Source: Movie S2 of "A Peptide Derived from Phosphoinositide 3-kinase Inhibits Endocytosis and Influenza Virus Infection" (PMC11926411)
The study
The authors ask which part of PI3K p110γ governs where the complex of Ras and PI3K is found in cells, and test what this means for endocytosis and influenza virus infection.

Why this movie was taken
It is paired with a wild-type film. A Cos-1 cell expresses H-Ras and the Ras-binding domain (RBD) of PI3K p110γ lacking its 28 N-terminal amino acids, each fused to part of a fluorescent protein (VN and VC). Their association gives a BiFC signal (apparently green). TagRFP-EEA-1 (apparently red) marks early endosomes; overlap looks yellow to orange. Serum-starved cells were given 100 ng/ml EGF during spinning-disk confocal imaging. Single panel, 71 frames; frame interval, exact EGF frame and scale are not given.

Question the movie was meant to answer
Where is the complex of Ras and the truncated RBD in the cell, and does its distribution relative to EEA-1 change when EGF is present?

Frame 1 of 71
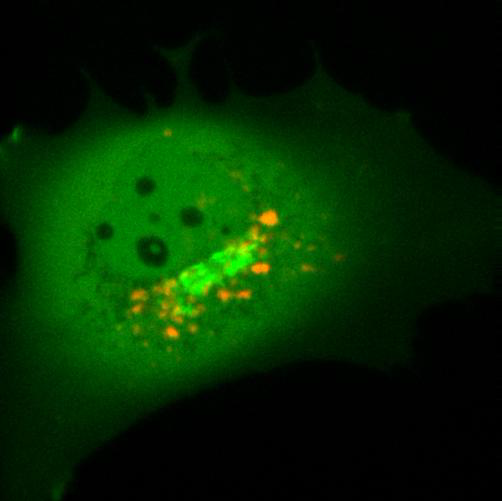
This Cos-1 cell reports where H-Ras meets the Ras-binding domain of PI3K p110γ: the split fluorescent protein lights up only when its halves join. H-Ras normally cycles between the Golgi, where it is palmitoylated, and the plasma membrane. In the authors' earlier work, activated Ras carries PI3K to endosomes, and their binding promotes clathrin-independent endocytosis [PMC3024431]. Removing 28 N-terminal residues from the domain tests whether they direct that localization. Because BiFC with GFP-family proteins is generally irreversible [PMC6597557], the signal shows where joined pairs accumulate better than it shows when they bind or separate.

At the start, the complex is concentrated in a compact ribbon beside the nucleus, probably Golgi, perhaps with recycling endosomes; no Golgi marker confirms this. A diffuse pool fills the cytoplasm and nucleus but is weak in the dark, nucleolus-like bodies, suggesting that many pairs are soluble rather than membrane-bound. The cell edge shows little continuous enrichment.

EEA-1 endosomes cluster around the ribbon, with a few farther out. Most remain distinct from the ribbon, but those clear of it hold on average about 15% more complex than the cytoplasm beside them, so modest overlap exists at the start; small Golgi elements lying against endosomes could contribute. This is probably the serum-starved baseline, although the frame of EGF addition is unknown.

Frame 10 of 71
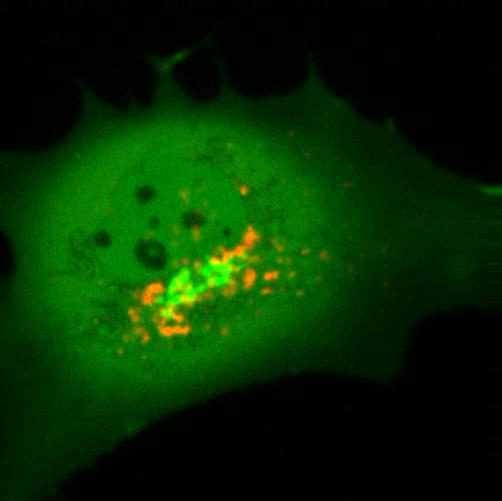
The early endosomes are regrouping around the complex's perinuclear store, while the store itself stays in place. Near the ribbon, separate EEA-1 dots give way to larger, elongated or curved assemblies, clearest from frame 7, at both ends of the ribbon and just beyond it. EEA-1 bridges endosomes carrying Rab5 and PI3P, so tethering is likely and fusion possible, probably aided by microtubule transport; closely packed vesicles would look the same here.

The complex of H-Ras and the truncated domain does not visibly follow. Its ribbon loosens into two connected lobes, and the diffuse pool remains. Away from the ribbon, the endosomes' local excess of complex falls to roughly half its starting level, so there is no new recruitment. At frame 5 the complex dims by about 40% in the thick cell body but not in the thin lamella, and it recovers at frame 6, when EEA-1 dims instead. A momentary disturbance of focus fits this better than dissociation; handling of the dish, perhaps to add EGF, could cause it but is unproven.

Small patches of complex come and go at the cell edge, probably in membrane folds or ruffles. None of this dates EGF addition firmly.

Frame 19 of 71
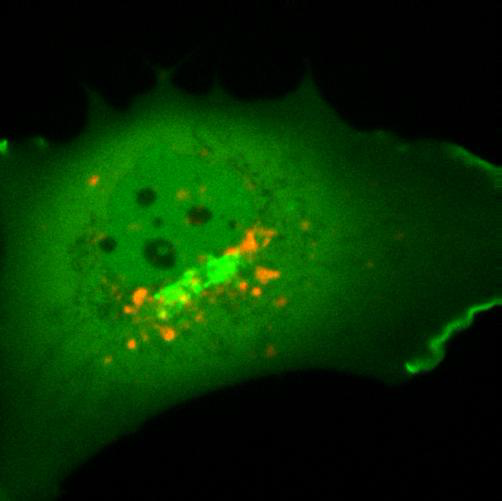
The cell has begun to extend and ruffle its margin, the clearest EGF-like response so far. Between frames 11 and 15 the lamella advances into the bay at its broad end, gaining about a quarter of its visible area. Short bright patches of complex flicker on both its margins from frame 12, and by frame 17 bright complex lines both sides. The lower margin then stops advancing as its band strengthens, as expected of a sheet folding into ruffles. In other cells EGF drives ruffling through PI3K and small GTPases such as Rac1 [PMC9012786], so EGF is probably acting by now, though spontaneous ruffling remains possible.

The truncated domain therefore does not keep the complex off the plasma membrane. Stacked membrane carrying H-Ras could brighten the edge without new binding, and no EEA-1 joins these bands.

Near the nucleus, EEA-1 clustering is greatest up to about frame 12 and then stops building: endosome number stays roughly level, and the largest assemblies shrink somewhat as separate bodies reappear. Most endosomes remain beside, not within, the complex's persistent ribbon, so endosomal recruitment is still not evident.

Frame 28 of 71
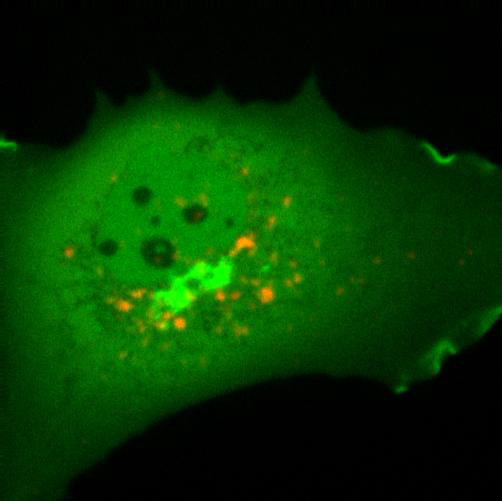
The lamella is now ruffling in cycles, which strengthens the case for active EGF signalling without dating its addition. At its lower margin the complex's band breaks up by frame 21, leaving a short piece inside the edge, re-forms as a taut line at frames 22 and 25, then gives way to a broader, slightly advanced sheet with a new fold behind its rim. Actin-driven folds that rise and move rearward would do this. Because joined BiFC pairs rarely separate, such rapid changes more likely reflect membrane folding than binding and release.

EEA-1 endosomes become more dispersed: the large perinuclear assemblies give way to smaller ones, and from frame 25 more faint dots occupy the lamella. That dispersal weakens my earlier case for fusion and favours reversible clustering. The peripheral dots could be newly formed endosomes or ones moved outward. They carry no evident complex, and the ribbon stays in place with little mixed signal, so recruitment to endosomes remains unsupported.

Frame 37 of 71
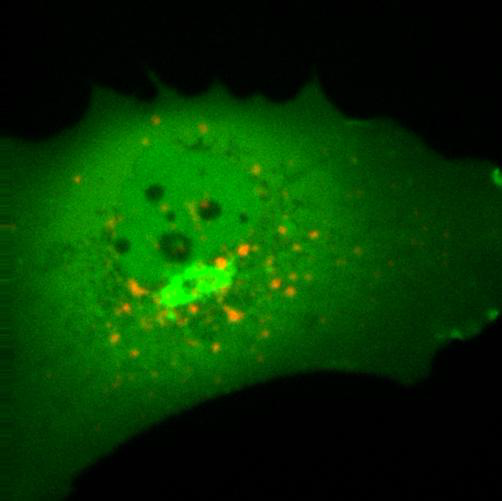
The lamella completes one ruffling burst and then quiets, with only weak renewal. At its lower margin the complex forms a continuous band at frame 29, still outlines an advanced, thicker fold at frame 31, and by frame 33 lies as a sharp line behind a dim, thin sheet. It is gone by frame 34; only short patches return by frame 37, with the margin slightly indented. The upper band is lost sooner. A fold moving rearward and flattening explains this better than the complex dissociating and reforming; loss from the focal plane could contribute.

EEA-1 endosomes spread farther around the nucleus, including its side opposite the ribbon, and a rod beside the ribbon at frame 33 gives way to separate round bodies, supporting reversible clustering. The ribbon draws into one compact body. Small complex-bearing spots near it lack evident EEA-1, so they are probably Golgi carriers or recycling endosomes. Mixed signal at the ribbon's margin remains limited, so recruitment is still unsupported.

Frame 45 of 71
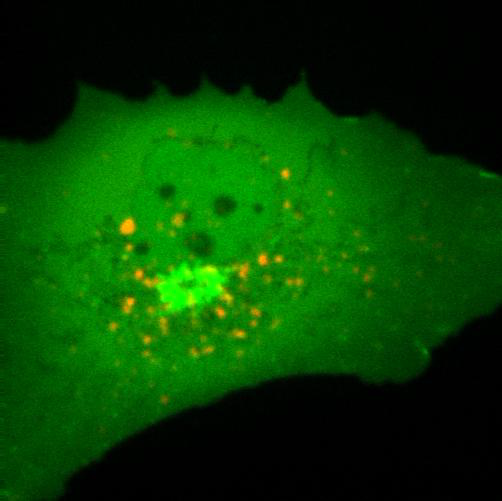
The lamella launches another, stronger ruffling burst, so the quiet at frame 37 was a pause and its patches probably the start of renewal. At frame 38 the complex already forms a continuous line along the lower margin, and at frame 40 the line ends in a curl. By frames 41 and 42 the line lies progressively inside a dim, thin sheet and shortens; by frame 43 it is gone, with little net advance of the edge. That inward travel is the clearest support yet for a fold swept rearward by actin. The curl could be an incipient macropinocytic cup, but no ringed vesicle follows.

EEA-1 endosomes reach farther into the lamella, where about twice as many are visible as at frame 37, while an elongated body beside the nucleus rounds up by frame 44. New endocytic delivery is possible, as are outward transport and a focal shift. The diffuse complex there has also risen, to more than twice its starting level, far more than in the nucleus; a thickening lamella or newly matured pairs could explain this. Mixed signal increases slightly along the ribbon, where EEA-1 spots crowd it, but most endosomes elsewhere show no distinct complex, so recruitment remains unproven.

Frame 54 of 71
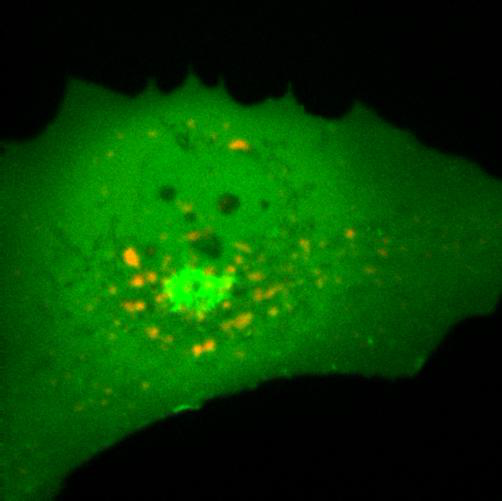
The ruffling burst in the lamella subsides, and what remains is scattered and brief. The complex marks a bright fold on the tail's margin only at frame 47 and short patches at the lamella's corner around frames 49 and 50. From frame 50 small patches also flicker along the concave margin beneath the cell body, ending in a clearer one at frame 54, so activity is appearing there. The lamella's rounded corner meanwhile narrows to a point as the edge beside it draws inward, so protrusion there is no longer outpacing retraction.

EEA-1 endosomes stay very mobile. What is probably one endosome at the nuclear flank becomes brighter and, from frame 51 to 54, moves along the nuclear rim to the side opposite the ribbon, probably on microtubules. The large body on the other flank elongates, rounds and becomes crescent-shaped, suggesting pulling by motors or shifting contacts between several endosomes; fusion is not resolved.

Neither large body acquires a distinct rim of complex. The ribbon becomes shorter and rounder. Small complex-bearing spots lacking evident EEA-1 become more common in the lamella and below the ribbon. Mixed signal at the ribbon's margin does not build, so frame 45's slight increase probably reflected crowding rather than recruitment.

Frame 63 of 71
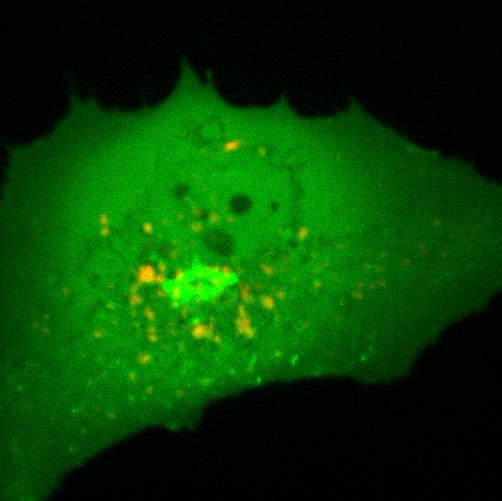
The cell moves its ruffling to the concave margin beneath the cell body. The complex's patch nearly vanishes at frame 55, returns at frame 56 as a short fold beside a small protrusion, is a bright curved fold at frame 57, and by frame 60 forms a wavy band farther along toward the lamella. At frame 61 the band has given way to a faint mesh of complex inside the margin, and by frame 63 to scattered dots and short rods. Complex-bearing dots without evident EEA-1 below the ribbon rise about two- to threefold over the interval. Collapsing ruffles may leave such folds or small endocytic carriers, but no ringed macropinosome appears, and a focal shift could also expose them. The opposite margin's corner retracts, leaving thin fibres.

Two touching EEA-1 bodies below the ribbon become one by frame 55 and drift toward it; the flank body swells, then fragments, so contacts remain reversible. From frame 61 the remaining endosomes hold more complex than the cytoplasm around them: about a third are distinctly enriched, compared with roughly one in five at frames 46 to 54, most often below the ribbon. This is the first sign of real overlap, though no rim is resolved and an altered focal plane could contribute. A thin complex-bearing strand below the ribbon at frame 59 is probably a carrier.

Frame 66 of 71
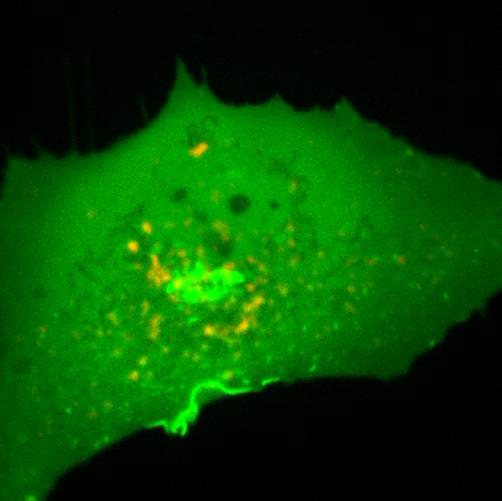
The cell builds its strongest ruffle yet on the concave margin, so frame 63's scattered dots did not mark the end of ruffling. At frame 64 the complex forms a short wavy line on the small protrusion, with a dim sheet beyond it. The line lengthens and forks by frame 65, and by frame 66 it is a long band with tight loops at one end, as expected if actin keeps crumpling H-Ras-bearing membrane. The loops could be starting macropinocytic cups, but no closed vesicle is seen. The opposite margin smooths as its corner retracts, leaving thin fibres.

EEA-1 endosomes keep exchanging contacts: the flank body becomes forked, then smaller, while those below the ribbon form a curved chain. The nuclear-rim endosome travels farther round. EEA-1 stands out clearly again by frame 65, yet about a third of the endosomes still hold distinctly more complex than their surroundings, nearly half of those below the ribbon. The overlap that appeared from frame 61 therefore persists and is not just a dimmer EEA-1 signal, although most endosomes remain without clear enrichment. Small complex-bearing dots also persist, mostly without EEA-1, and the ruffle carries none.

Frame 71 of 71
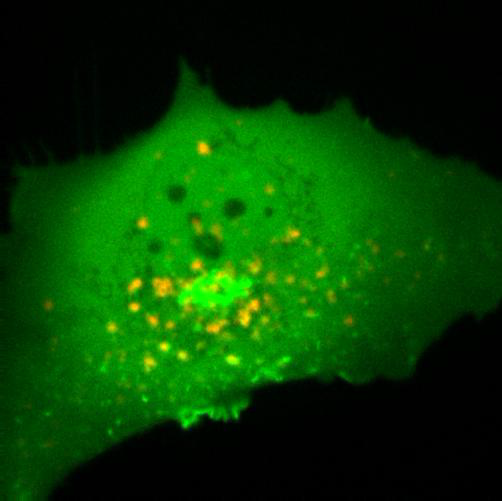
The cell ruffles vigorously to the end and now shapes the concave margin into closed rings. At frame 67 the complex's band opens into a folded sheet with a small ring at its tip, which flattens by frame 68. A ring reappears faintly near the same place at frame 69, is clear with a dim centre at frame 70, and remains at frame 71, smaller and less distinct, beside a new comb-like ruffle. These are probably macropinocytic cups seen in cross-section, though curled folds would look similar, and no ring is seen moving inward.

EEA-1 endosomes just inside the ruffle now carry the strongest mixed signal. From frame 68 several compact bodies there coincide with bright spots of complex, and by frame 71 they are prominent; about half of the endosomes below the ribbon are distinctly enriched over their surroundings. They are the best candidates for endosomes carrying complex, perhaps delivered from the ruffling membrane, although their entry was not followed. Endosomes elsewhere show less enrichment. The truncated complex thus stays mainly in the ribbon, diffuse pool and ruffles, with limited, late overlap with EEA-1.

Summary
H-Ras on Golgi and plasma membranes can bind PI3K's Ras-binding domain, and BiFC marks where joined pairs accumulate. At frame 1 the truncated complex fills a ribbon beside the nucleus, probably Golgi, plus a diffuse pool in cytoplasm and nucleus, while EEA-1 endosomes cluster alongside. From frames 11 to 19 the lamella advances and ruffles, and complex-bearing bands line its margins. This resembles EGF-driven, PI3K/Rac-dependent actin assembly, though EGF addition is undated. Further bursts peak near frames 29–31 and 38–42, their bands sweeping inward as folds probably collapse. From frames 50–54 ruffling shifts to the concave margin beneath the cell body, leaving short-lived rods and dots by frame 63, then strong folds and ring-like, possible macropinocytic cups at frames 66–71. Meanwhile the total complex signal rises by about 60% by frame 45, most in the lamella, through pair maturation, thickening or focus. The ribbon shortens and rounds between frames 28 and 54. EEA-1 endosomes gather (frames 7–12), disperse (frames 21–45) and keep exchanging contacts. From frame 61 more of them, especially those nearest the ruffle, carry complex.

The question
The movie answers partly. The complex accumulates in the perinuclear ribbon and diffuse pool throughout, and in ruffles from about frame 12. EEA-1 bodies mostly sit beside the ribbon. Away from it, modest overlap at frame 1 weakens, and through frames 7–54 only about one endosome in five or fewer is distinctly enriched in complex. From frame 61 about a third are, and about half of those below the ribbon at frames 67–71, so redistribution onto EEA-1 is real but late and limited. In the wild-type film, by contrast, ruffles give rise from about frame 25 to large round macropinosomes whose rims carry both complex and EEA-1, many later losing EEA-1; the nucleus stays darker than the cytoplasm and no bright compact ribbon forms. The contrast fits a role for the deleted residues in directing the complex to endocytic membranes, but it rests on one cell per construct, and the truncated cell also makes few cup-like rings and no visible macropinosomes. EGF addition is unmarked, so the timing cannot be tied to it, and near-irreversible BiFC hides unbinding.

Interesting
1. Small complex-bearing dots and rods, mostly without EEA-1, multiply below the ribbon from about 10 per frame before frame 46 to about 50 at frames 67–71, alongside ruffling of that margin. The complex may enter early macropinosomes or EEA-1-negative carriers, or simply mark collapsed folds; the brighter diffuse pool may aid detection. Confidence is high in the increase, low to moderate in its meaning. Fluorescent dextran with Rab5, APPL1 and Rab11 markers would separate these possibilities.

2. The cell relocates ruffling from the lamella to the concave margin from about frames 50–54, while the opposite margin's corner retracts near frames 63–64. Signalling or actin competence may shift locally, or the cell may be repolarizing; spontaneous switching is possible. Confidence is high in the relocation, low in the cause. A PIP3 or active-Rac sensor, with and without PI3K inhibition, would test it.

3. The nucleus contains diffuse BiFC signal at least as bright as the cytoplasm, though H-Ras is normally membrane-anchored by lipids; in the wild-type film it is clearly darker than the cytoplasm. The truncated domain may form more soluble pairs, or unlipidated H-Ras, cleaved fusions or spontaneous fragment assembly could explain it. Confidence is high in the difference between the two cells, low in its origin. More cells, a Ras-binding-dead domain and a non-prenylated H-Ras, with immunoblots for cleavage, would show how much diffuse signal reflects true membrane-linked complex.

